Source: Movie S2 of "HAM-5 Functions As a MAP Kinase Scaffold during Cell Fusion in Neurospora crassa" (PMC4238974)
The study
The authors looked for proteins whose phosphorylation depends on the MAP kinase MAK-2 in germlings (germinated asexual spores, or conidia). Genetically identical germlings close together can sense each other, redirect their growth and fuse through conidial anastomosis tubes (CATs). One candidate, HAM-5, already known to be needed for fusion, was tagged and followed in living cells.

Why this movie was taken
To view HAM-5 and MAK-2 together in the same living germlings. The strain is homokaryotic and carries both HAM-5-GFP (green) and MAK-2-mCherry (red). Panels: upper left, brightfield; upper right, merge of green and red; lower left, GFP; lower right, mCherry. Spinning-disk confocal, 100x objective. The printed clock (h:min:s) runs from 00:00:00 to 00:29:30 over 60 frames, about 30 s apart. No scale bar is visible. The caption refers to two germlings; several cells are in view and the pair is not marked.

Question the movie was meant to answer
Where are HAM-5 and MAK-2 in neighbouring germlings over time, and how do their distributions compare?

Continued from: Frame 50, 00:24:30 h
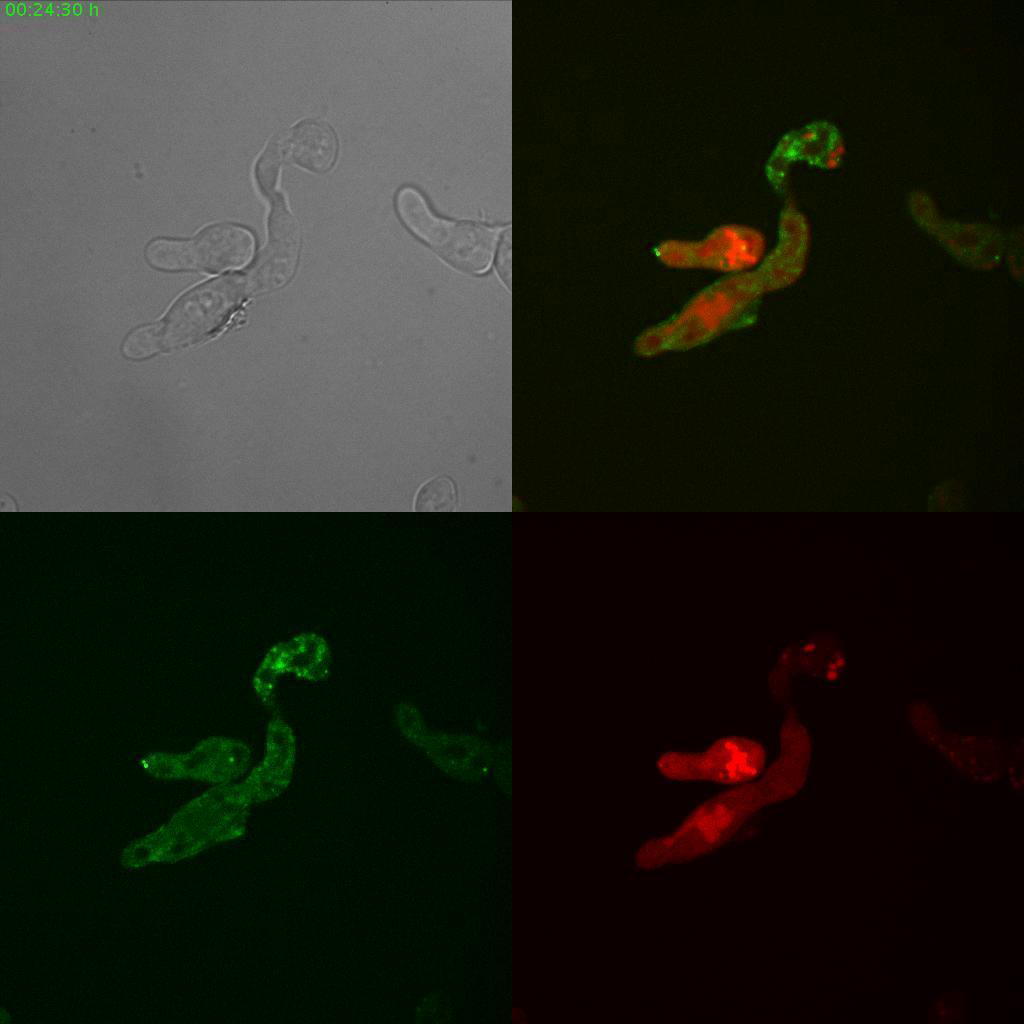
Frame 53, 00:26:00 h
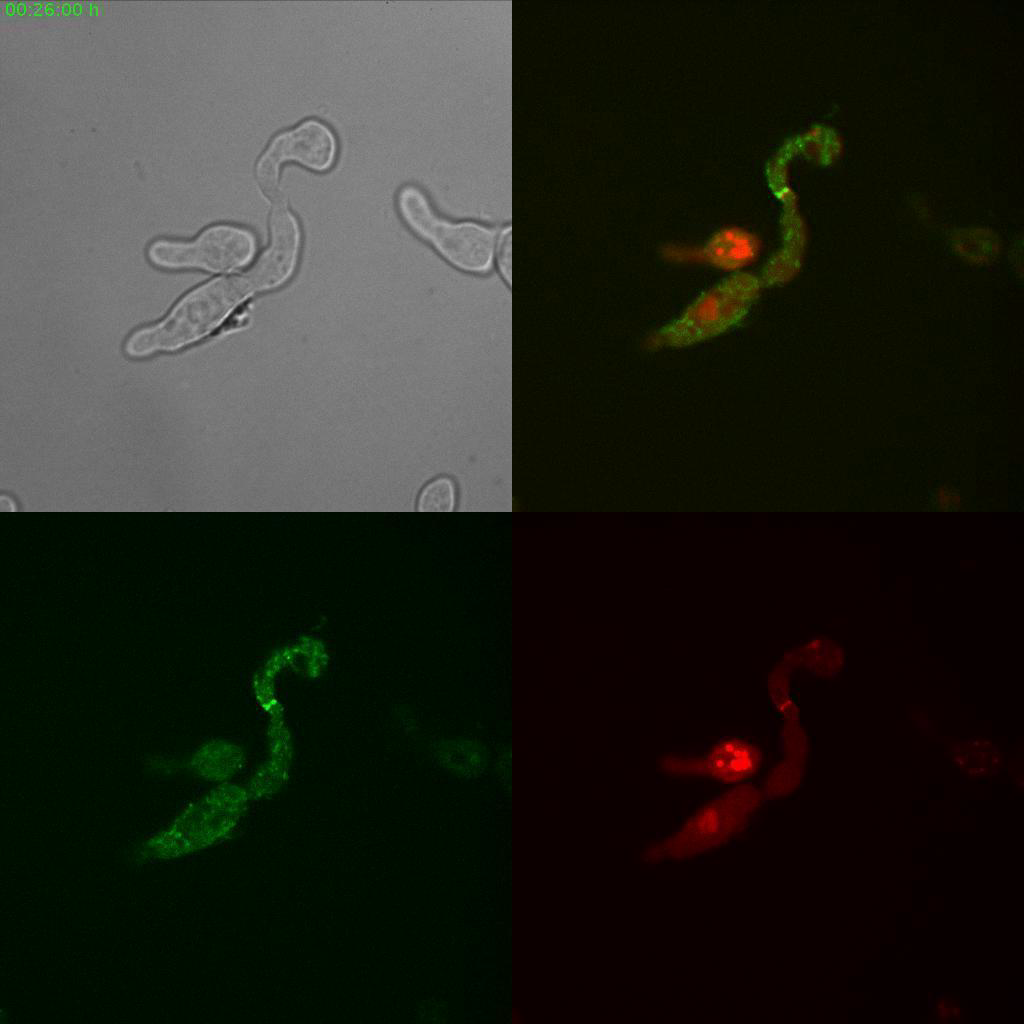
Cytoplasm now appears to be flowing between the partners, the first strong sign that the cells have fused. MAK-2-mCherry in the upper tube, steady at about 0.4 of the partner's level before fusion, rises a little at 25:00 in the same plane as 24:30, then reaches roughly 0.9 by 26:00. The upper tube's own signal has nearly doubled, which dimming of the large cell cannot explain, while the neighbour has dimmed. The upper spore body brightens less and later than the tube, as expected if soluble MAK-2 enters at the contact and diffuses back. A pore has therefore probably opened at about 25:00, some eleven minutes after apparent contact.

HAM-5 remains concentrated at the contact, and MAK-2 forms a bright bar over it at 25:30 and 26:00, among the clearest overlaps so far. The bar's return follows a jump in focal plane, so its time of assembly is uncertain. Puncta still dot the upper tube and spore body, now about four minutes into the assembled phase, mostly without clear MAK-2 counterparts.

Diffuse HAM-5 stays unequal, so it does not follow MAK-2 across. The large germling's finer HAM-5 puncta could mark early reassembly or simply cortex now in focus.

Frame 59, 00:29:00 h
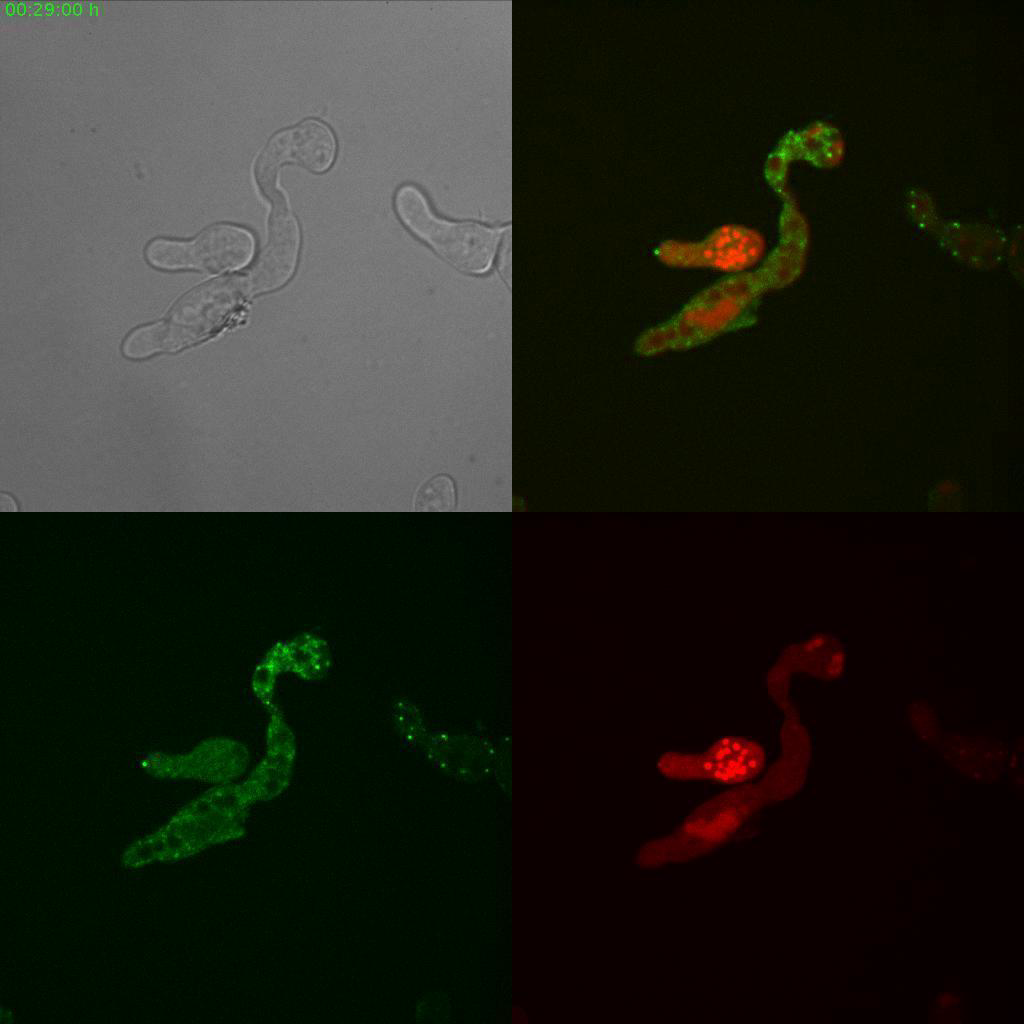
The partners now share MAK-2, so they have very probably fused. MAK-2-mCherry reached the same level in both tubes by 26:30-27:00, and the upper spore body kept filling behind the upper tube. At 29:00 the focal plane returns near that of 24:30, when the upper tube held well under half the partner's level; it now holds about 0.8, so the change is not a focus effect.

The contact assembly is remodelled as this happens. HAM-5 and MAK-2 split from one bar into two spots at the edges of the junction by about 27:00, then the HAM-5 spots fade by 28:30 while weak MAK-2 remains. This would fit a pore opening in the middle and leaving both proteins at its rim, but the opening itself is not resolved.

The large germling also assembles HAM-5: bright puncta appear in its tube and spore body at about 26:30-27:30, roughly 8 minutes after its last onset, and thin out by 28:30. The upper cell keeps its own puncta and contact spots meanwhile, so the clean antiphase has weakened. In other work, fused germlings oscillate together (PMC4831770), but this overlap is too short to show that. At 29:00 strong puncta in the upper cell appear with the refocus, so they need not be new.

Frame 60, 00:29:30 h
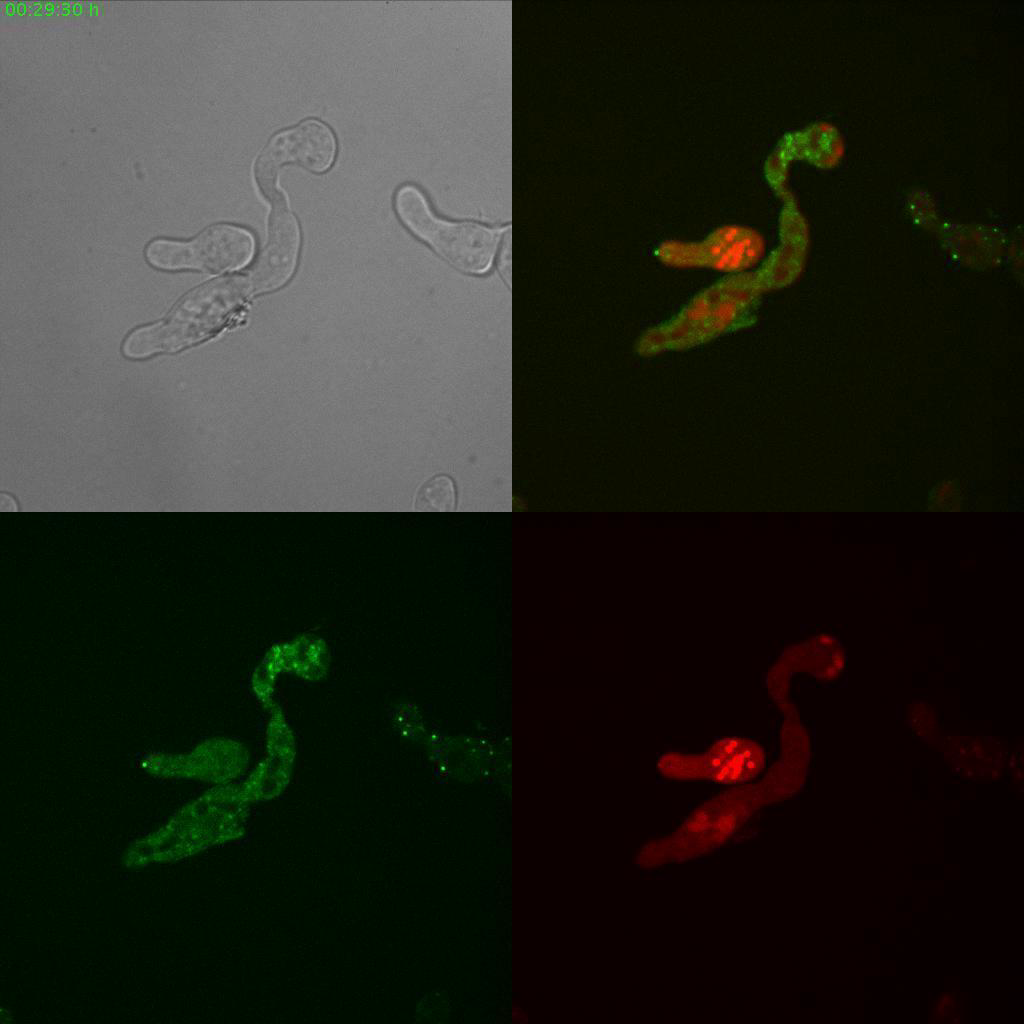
The upper germling still holds more assembled HAM-5 than its partner, but its puncta look softer and less separate than 30 s ago, against patchy cytoplasm. The neighbour's tip spot and the distant germling's puncta stay sharp, so some dispersal is possible, although a slight local focus change could blur the upper cell alone. The large germling remains mostly diffuse with fine mottling. Neither HAM-5 nor MAK-2 forms a cap or bar at the junction, as at 29:00, but the junction is again partly out of focus.

MAK-2-mCherry stays nearly even across the contact, as it has been since about 26:30, so the partners very probably share cytoplasm through an open pore, although no opening in the wall is itself visible. HAM-5 stays unequal, which would fit a large protein held in assemblies crossing more slowly than soluble MAK-2.

Bright MAK-2-mCherry bodies rearrange in the large cell and the neighbour, again fitting mobile vacuoles. Overall, HAM-5 alternates clearly between partners; MAK-2 follows the same rhythm at the large tip, slightly ahead of HAM-5, and joins it at the contact before fusion.

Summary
Genetically identical germlings steer toward each other and fuse, apparently by taking turns in two signalling states. In this pair, HAM-5 gathers into puncta at the tip and cortex of one cell while it is mostly diffuse in the partner, and then the states swap. The upper germling is assembled at 0:00, the large one from about 3:00, the upper from 6:30-7:30 and the large from 10:00-10:30. Meanwhile both tips grow and close the gap, apparently touching at 13:30-14:00. Handovers continue at the contact: upper about 14:30, large 18:30, upper 22:00. Each cell's cycle takes roughly 8 minutes, with brief overlaps. MAK-2 stays largely cytoplasmic but also cycles at the large tip, appearing at about 1:30, 9:00 and 17:00. At about 25:00 MAK-2-mCherry begins to rise in the dimmer upper cell, and by 26:30-27:00 both tubes are equal, so a pore has very probably opened about eleven minutes after contact. The HAM-5 and MAK-2 bar at the junction then splits into two spots and fades. A short large-cell HAM-5 phase from 26:30 overlaps the upper cell's.

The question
The movie answers largely, and best for HAM-5: it alternates between partners, as successive swaps at 0:00, 4:30, 9:00, 14:00, 16:30, 21:00 and 24:00 show. MAK-2 shares its place and rhythm at the large tip, where its cap comes and goes three times, rising about a minute before HAM-5 and, in the first cycle, leaving before it. In the dimmer upper cell MAK-2 only faintly lines the tip during HAM-5 phases. The two overlap along the junction at 25:30-28:00 and in a few puncta elsewhere, but many HAM-5 puncta show no MAK-2, which its bright cytoplasmic pool and shifting focus could hide. Shared location and timing are supported; binding is untested here, although other work finds that HAM-5 is a MAK-2 scaffold (PMC4239118).

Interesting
1. MAK-2 becomes visible at the large tip before HAM-5 clusters there, in three cycles. A first wave of kinase might precede and trigger scaffold assembly, or small amounts of HAM-5 may arrive unseen. I am moderately sure of the order, at 30 s sampling and in one cell. Faster imaging with the two tags swapped would test it.

2. HAM-5 keeps alternating for about eleven minutes after apparent contact, until MAK-2 starts to mix. Touch alone does not end the dialogue; wall opening might. I am confident of the cycling and the mixing, less so of when the cells touched. Tracking a wall dye alongside soluble GFP in one partner would time both events.

3. MAK-2-mCherry evens out within about two minutes, while HAM-5 stays unequal for at least four. Large HAM-5 assemblies may cross the pore slowly or be held at the cortex. I am fairly sure, because matched focal planes agree. Photoconverting HAM-5 in one cell would show whether it crosses.

